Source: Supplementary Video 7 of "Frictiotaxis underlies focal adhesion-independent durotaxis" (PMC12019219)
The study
The authors place weakly adherent cells in narrow agarose microchannels of uniform or graded stiffness, and ask whether and how cells lacking focal adhesions respond to the mechanical properties of their surroundings.

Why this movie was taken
It is part of the description of the actomyosin machinery in confined cells. A Walker 256 carcinosarcoma cell (rat line, non-adherent subline) expressing myosin light chain-GFP is filmed live; brightness (greyscale) reports myosin. No drug treatment is mentioned. Channels in the study are about 10 × 10 µm, agarose bonded to glass coated with PLL-g-PEG; whether this channel has uniform or graded stiffness is not stated. Images are single planes along the cell-agarose interface. The same cell is shown twice: top, raw sequence; bottom, registered sequence (in the methods, frames are aligned in Fiji so that myosin movement can be followed independently of cell displacement). The printed clock runs from 0 to 390 s; frames appear to be about 10 s apart. Scale bar 10 µm.

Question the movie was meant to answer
How is myosin distributed along the confined cell, and does it move, and in which direction, relative to the channel and to the cell itself?

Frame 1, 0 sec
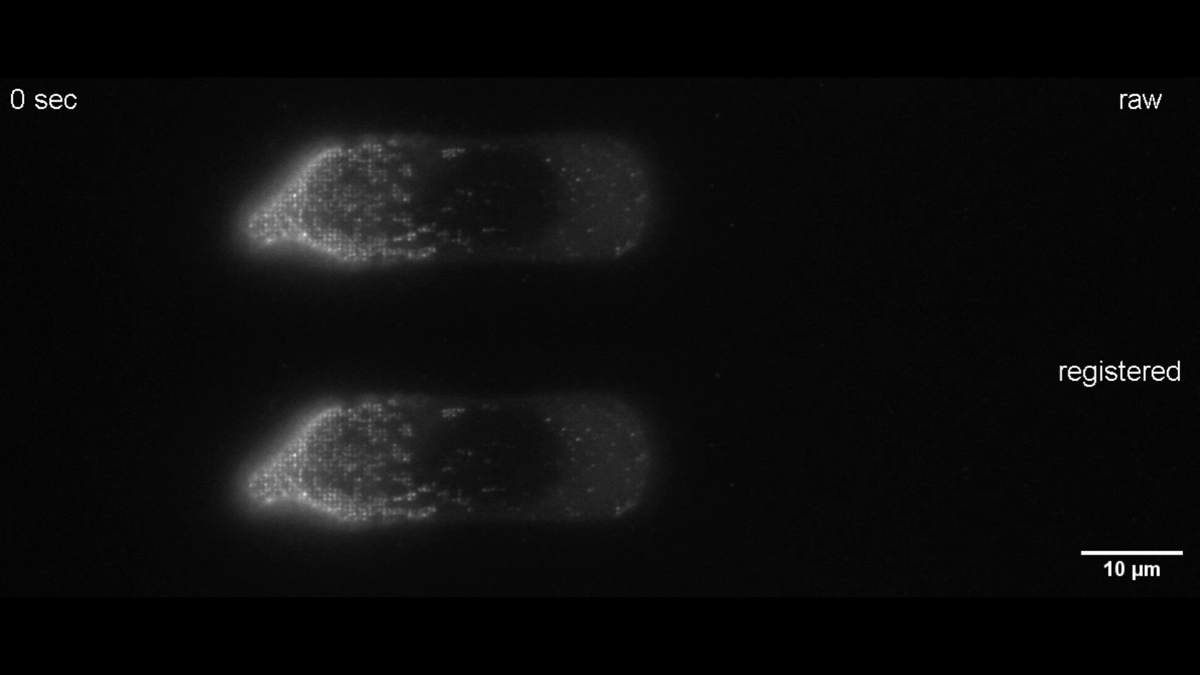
The cell is a Walker 256 carcinosarcoma cell of the non-adherent subline, confined in an agarose channel. It lacks focal adhesions, and the PLL-g-PEG-coated glass offers little to grip, so any force it exerts must pass to the walls by friction or pressure. Its engine is the actomyosin cortex under the membrane: myosin II assembles into bipolar filaments that pull on actin. In other confined, weakly adherent cells, contraction concentrated at the rear draws cortex backward, and friction between this flow and the walls pushes the cell forward. The raw view will show myosin movement relative to the channel, and the registered view movement relative to the cell.

The cell is already strongly polarised. It fills the channel for roughly 40 µm, and myosin light chain-GFP is densest at one tapered, partly wall-detached end, consistent with a contracted rear. Myosin thins to scattered clusters along the middle, where a dark zone may mark the nucleus lying close to the cortex, and is sparse and punctate in the blunt, rounded opposite end, probably the front. The puncta are probably myosin filament clusters, though their square-grid alignment looks like an imaging or processing effect rather than cortical order. One frame cannot show migration or flow; the direction is inferred from shape and myosin distribution.

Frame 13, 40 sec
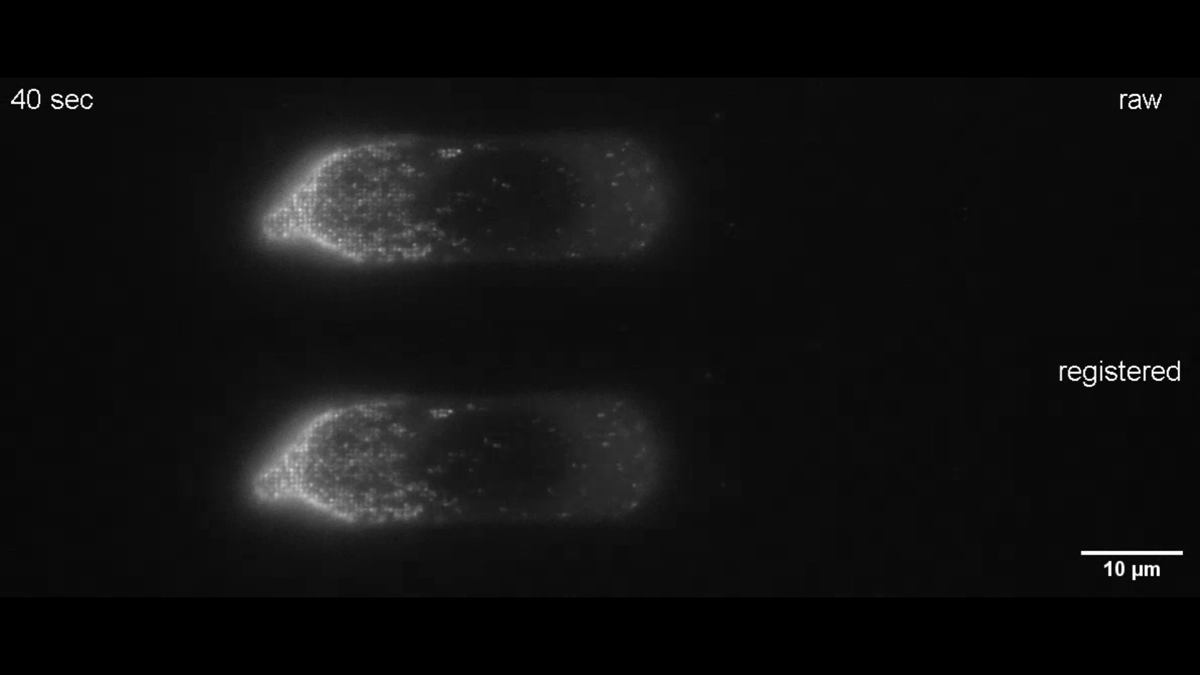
The cell is migrating toward its blunt end, confirming that the myosin-rich taper is the rear. In the raw view the front advances by roughly 2 µm and the rear by 1.2-1.7 µm in 40 s (about 2-3 and 2 µm/min), so the body translates while lengthening slightly at most.

The myosin tells how: the distinct cluster along one side of the midbody, and the lower edge clusters ahead of the rear, stay almost fixed to the channel while the cell moves past them. In the registered view the midbody cluster shifts about 1 µm toward the rear, somewhat less than its true shift relative to the cell, because the cell itself still creeps forward there. Midbody cortex thus flows backward relative to the cell with little detectable slip against the wall, probably because friction couples it to the agarose without focal adhesions.

The dense rear cortex is not held. Near the tip it travels forward along the channel at almost the cell's own speed, and this falls to about 0.6 µm/min some 11-15 µm further forward. The rear network is therefore shortening toward the held midbody, as expected if its dense myosin contracts it. The grid pattern limits tracking of single puncta; many midbody and front puncta change between frames, suggesting filament turnover or movement in and out of focus.

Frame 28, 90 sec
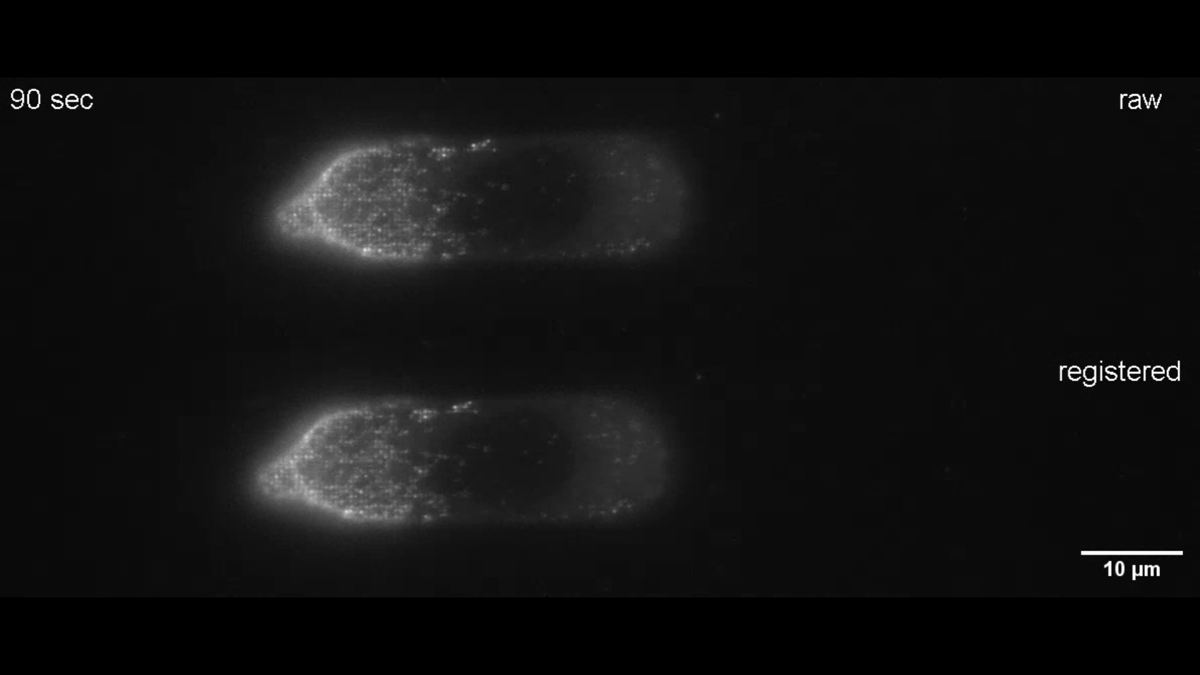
The cell keeps advancing while its cortex converges on the border between the dense rear and the midbody, and myosin is now being added ahead of the existing clusters. Relative to the channel, the front gains about 1.7 µm in 50 s and the tapered rear about 1.3 µm, so the cell lengthens slightly. The midbody side cluster meanwhile slips about 0.7 µm rearward along the wall. Against the cell it moves back roughly 2.1 µm (about 2.5 µm/min), faster than the cell migrates, so wall coupling here includes measurable slip. The cortex near the rear tip still moves forward along the channel at about 1.5 µm/min, so the rear network shortens from both sides.

A faint group just ahead of that cluster brightens from about 60 s. It slips only about 0.3 µm along the channel while sliding rearward in the cell, which suggests local myosin assembly or recruitment rather than transport from the rear. Puncta also multiply along the opposite edge behind the front by 80-90 s. The leading cap remains myosin-poor, and the dense rear cortex persists, probably fed partly by this rearward flow.

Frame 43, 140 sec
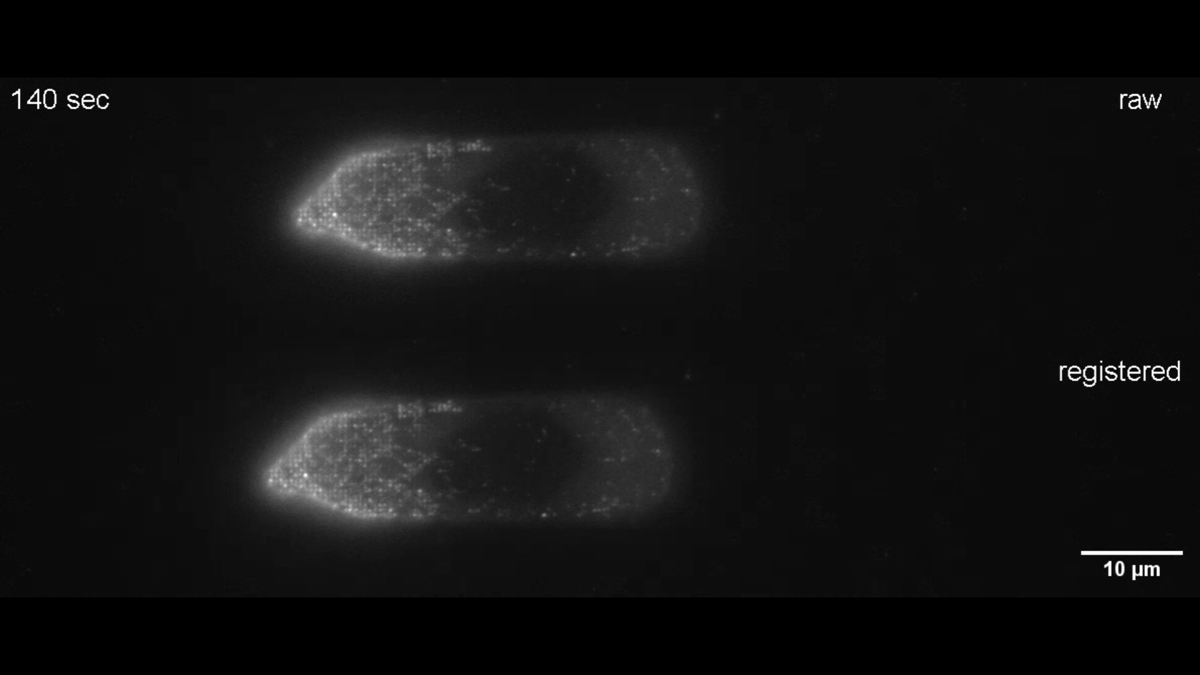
The cell keeps moving at about 2 µm/min, and its rear now keeps pace with the front. Both ends advance roughly 1.7 µm in 50 s, so the slight lengthening stops.

Cortical flow persists: the paired midbody clusters slip about 0.5-0.75 µm rearward along the channel and move back nearly 2 µm in the registered view. They spread along the edge. The rear one dims by about a quarter while the forward one keeps its brightness, suggesting remodelling or partial disassembly as cortex nears the rear rather than passive carriage of intact filaments.

At the rear, the small tail that had a brighter cortical band across its base merges into a sharper cone with puncta reaching its tip. Cortex near this tip continues forward along the channel at about 1.6 µm/min while midbody cortex slips the other way, so contraction is the likely cause of the tail being pulled in, although a focus change could contribute. Myosin at the forward border of the dense zone forms a faint oblique line by 120-140 s, possibly an actomyosin bundle. The front remains comparatively myosin-poor.

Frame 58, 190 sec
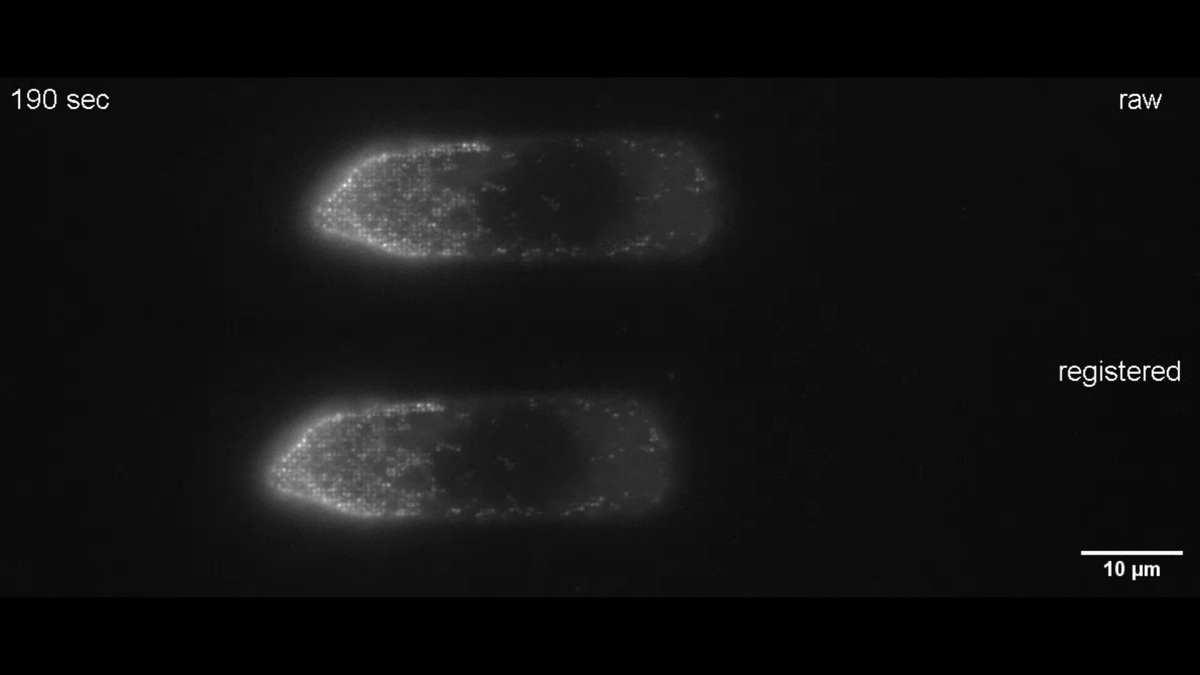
The cell keeps moving at about 2 µm/min, with the rear now very slightly outpacing the front. The rear advances roughly 1.8 µm and the front 1.5 µm in 50 s, so the cell shortens slightly. The pinched tail is drawn into a blunter, smoother cone, and by 190 s myosin lines its margin as a beaded rim, consistent with contraction retracting the tail, although focus could add to the rim.

The forward of the two midbody side clusters slips only about 0.2 µm along the channel but moves back nearly 2 µm relative to the cell. It brightens by almost half as it merges with the rearward one into a continuous strip joining the dense rear cortex, which points to reorganisation with local myosin addition.

Ahead of it, a small central group that had been only faint puncta brightens from about 160-170 s and slips less than 1 µm rearward. By 180-190 s a small cluster also lies over the dark zone. The dark zone instead travels with the cell, supporting a nucleus beneath the flowing cortex. Clusters become more distinct along the forward edges and near the leading cap, probably assembling there.

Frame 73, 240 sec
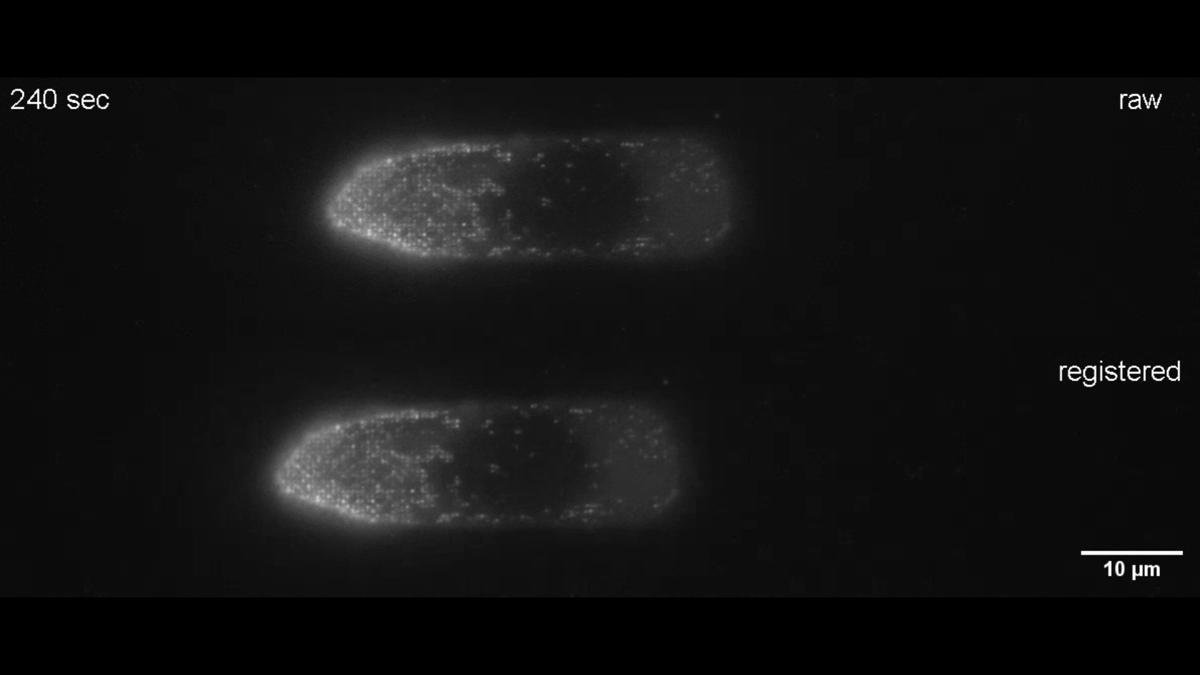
The cell moves a little unevenly: it slows to about 1.4 µm/min until 210 s, then advances at roughly 2 µm/min, without stopping. Both ends gain about 1.5 µm in 50 s, so length holds. The side strip and central group stay within about 0.5 µm of their channel positions, so wall coupling persists while the advance varies. Relative to the cell they move back 1.5-2 µm, though the registered cell itself drifts forward by about 0.9 µm, which understates this flow.

The dense rear zone now reaches the central group, which joins its forward border as an irregular chain by 240 s. The rear network is thus renewed at its front by clusters that first appeared ahead of it, while its rearmost cortex keeps moving forward along the channel and shortens it from behind. Clusters brighten just ahead of this border and across the dark nuclear zone from about 220 s, probably by local assembly; one of them lies close to a cluster seen there at 180-190 s that had faded in between.

The tail rounds further and its beaded rim becomes less distinct, so that rim was probably transient or focus-dependent. The leading cap remains myosin-poor, with smaller, scattered puncta.

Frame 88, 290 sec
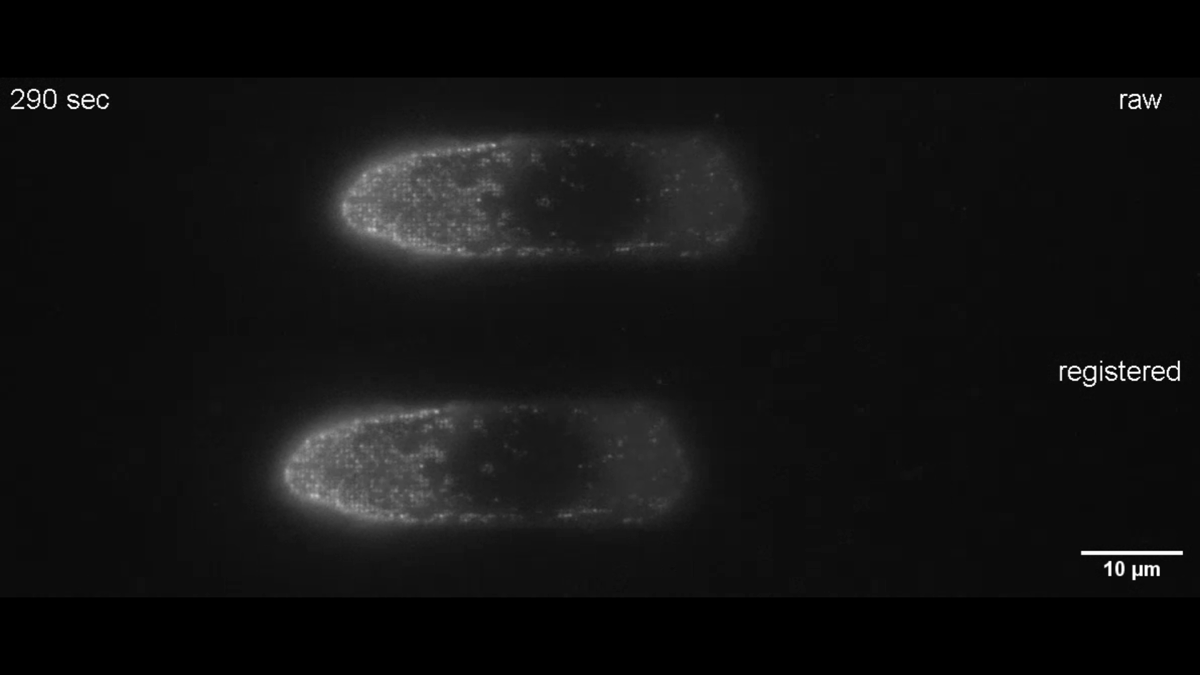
The cell migrates steadily at about 1.6 µm/min, both ends gaining roughly 1.3 µm at constant length. The central group and side strip again hold their channel positions, so the rear advances toward a held cortex and the dense network behind the central group shortens by about 1.4 µm. The dense zone as a whole keeps its length, because its forward border moves on past the group by about 1 µm as myosin fills in ahead. Contraction or loss behind is therefore roughly balanced by renewal in front. Relative to the cell the held clusters move back about 1.4 µm. The registered view shows less than half of this, because the cell itself drifts forward there.

Small clusters in the dark nuclear zone, including a ring-like one, also stay near their channel positions while the zone advances, again favouring flow over the nucleus. Behind the front, puncta along one edge become a more continuous strip by 280-290 s, probably by local myosin recruitment or filament alignment. The tail rounds further and its beaded rim is clearer again, although focus may contribute. The leading cap remains myosin-poor.

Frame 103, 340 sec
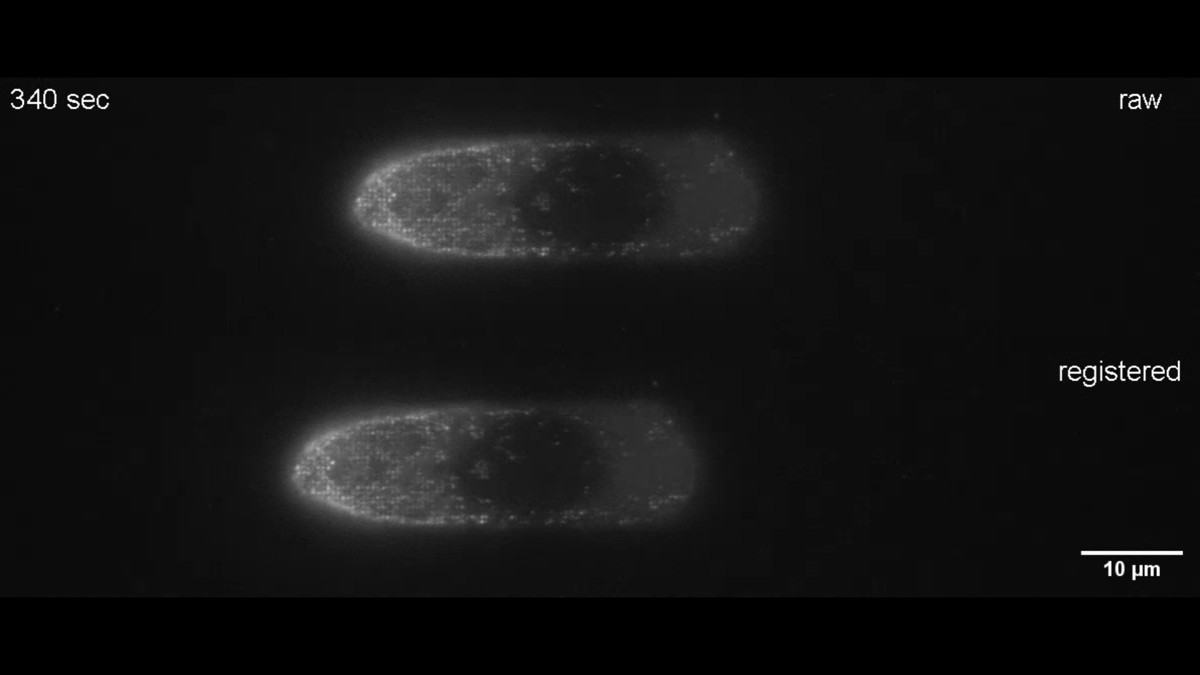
The dense rear myosin network moves forward with the cell by renewal at its front, as the cell migrates at about 1.6 µm/min with both ends gaining roughly 1.2-1.4 µm. Myosin fills in ahead of the central group, which becomes indistinct within the network by 330-340 s, so the forward border advances with the cell and the dense zone keeps its length. Within the network, cortex is drawn forward along the channel, fastest near the tip (about 1.4 µm/min) and slowest toward the border, so the older network is shortening while local assembly or recruitment probably offsets loss behind.

The ring-like cluster over the nuclear zone stays within about 0.3 µm of its channel position while the zone and both cell ends move past. Relative to the cell, this cortex flows back about 1.4-1.6 µm, so midbody wall coupling with little slip persists. The strip behind the front breaks into scattered puncta, so it was short-lived, while puncta gather along the same edge nearer the still myosin-poor cap. The rear's marginal rim dims, perhaps through remodelling or focus change.

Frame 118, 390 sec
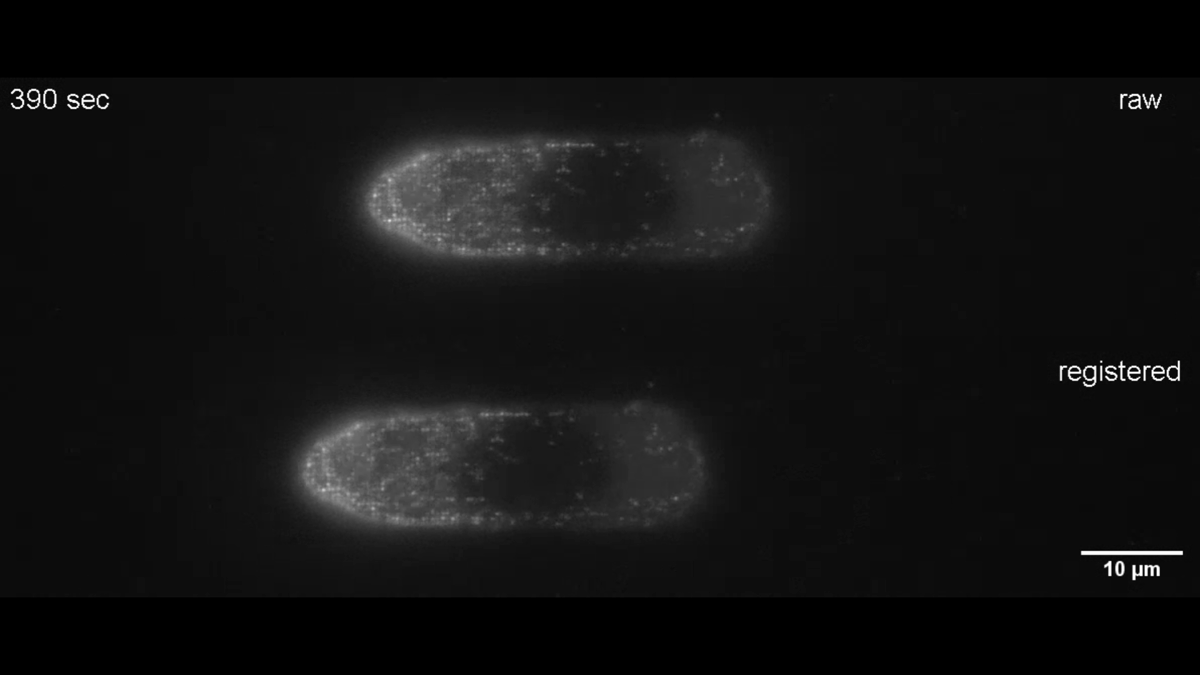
The cell ends the movie still migrating at about 1.6 µm/min: both ends gain about 1.3 µm in 50 s at constant length, with no clear further slowing. The ring-like cluster stays almost fixed to the channel and loosens into separate puncta as the dense rear network closes on it from behind. Cortex that lay over the nuclear zone is thus being taken into the rear, as happened to the earlier central group.

A row of puncta along one side of the midbody becomes a distinct strip from about 350-360 s and also holds its channel position while the cell passes, consistent with local myosin assembly or recruitment on wall-coupled cortex. A small cluster also brightens within the cap from about 360 s, and puncta outline more of the leading margin by 370-390 s than at any earlier time, when they were sparse and intermittent there. Assembly may therefore now reach the front edge, although focus could contribute.

Throughout, myosin stays rear-enriched and flows rearward relative to the cell. Along the channel, midbody cortex is nearly held or slips slightly backward, while cortex near the rear tip is pulled forward. This convergence fits rear contraction with friction-based propulsion, though no force was measured.

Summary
The Walker cell carries its actomyosin engine at its rear and migrates in the opposite direction. Myosin is densest in the rear cortex, thins over the dark, probably nuclear, zone and is sparse in the blunt leading cap. From 0 to 390 s both ends advance roughly 12 µm, at about 2.0 µm/min in the first half and 1.7 µm/min in the second, without a stop. Cell length changes by only about 1 µm.

The cortex converges. Midbody clusters stay nearly fixed to the channel or slip slightly backward, while dense cortex near the rear tip moves forward along the channel at 1.2-1.9 µm/min, almost with the cell. Everything therefore flows rearward relative to the cell, fastest at the midbody and slowest at the tip. New clusters brighten ahead of older ones from about 60 s, probably by local assembly. The dense network reaches the central group by 240 s and closes on the ring-like cluster as it breaks up by 390 s, keeping a nearly constant length from about 240 s. The pinched tail becomes a cone and later a rounded end, probably through contraction. In confined zebrafish stable-bleb cells, rearward cortical flow coupled by friction drives migration (PMC4328143); the same could hold here, but force was not measured.

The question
Myosin is strongly enriched at the rear throughout: the rear half of the cell holds about 75% of the signal at the start and 72% at the end. Relative to the channel, movement depends on position: forward near the rear tip, close to zero some 15-23 µm ahead of it, and rearward at about 0.2-0.4 µm/min just beyond, with more slip in the side cluster at 40-140 s. Relative to the cell, midbody myosin moves rearward at roughly 2 µm/min, equal to or slightly above the migration speed. The movie answers distribution and direction clearly, but speed and slip less precisely. A 0.5 µm grid fixed in the image could make single puncta look stationary, and cluster turnover limits tracking, especially in the dense rear and the cap. Registration removes only about half the displacement, so the lower view understates flow. One cell in one plane cannot establish generality or mechanism.

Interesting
1. Myosin clusters appear over the midbody and nuclear zone, hold their channel positions and join the rear network. The rear may be renewed by assembly ahead of it as well as by transport. Confidence is moderate, because focus changes could mimic assembly. Photobleaching recovery or single-molecule imaging, with an actin marker, would separate the two.

2. The dark zone travels with the cell while cortical clusters pass across it. The nucleus may be only loosely coupled to this flowing cortex. The relative movement is fairly certain, but the zone's identity is not. A DNA marker, followed by LINC-complex disruption, would test this.

3. The rear network shortens by roughly 10% per minute between its forward-moving tip and the held midbody, yet it neither brightens nor gets shorter overall. Myosin may be lost from the contracting rear about as fast as it is added ahead. Confidence is moderate: the velocity gradient recurs in every interval, but bleaching and signal from outside the plane blur the balance. Tracking bleached stripes, with myosin or actin turnover acutely blocked, would test it.

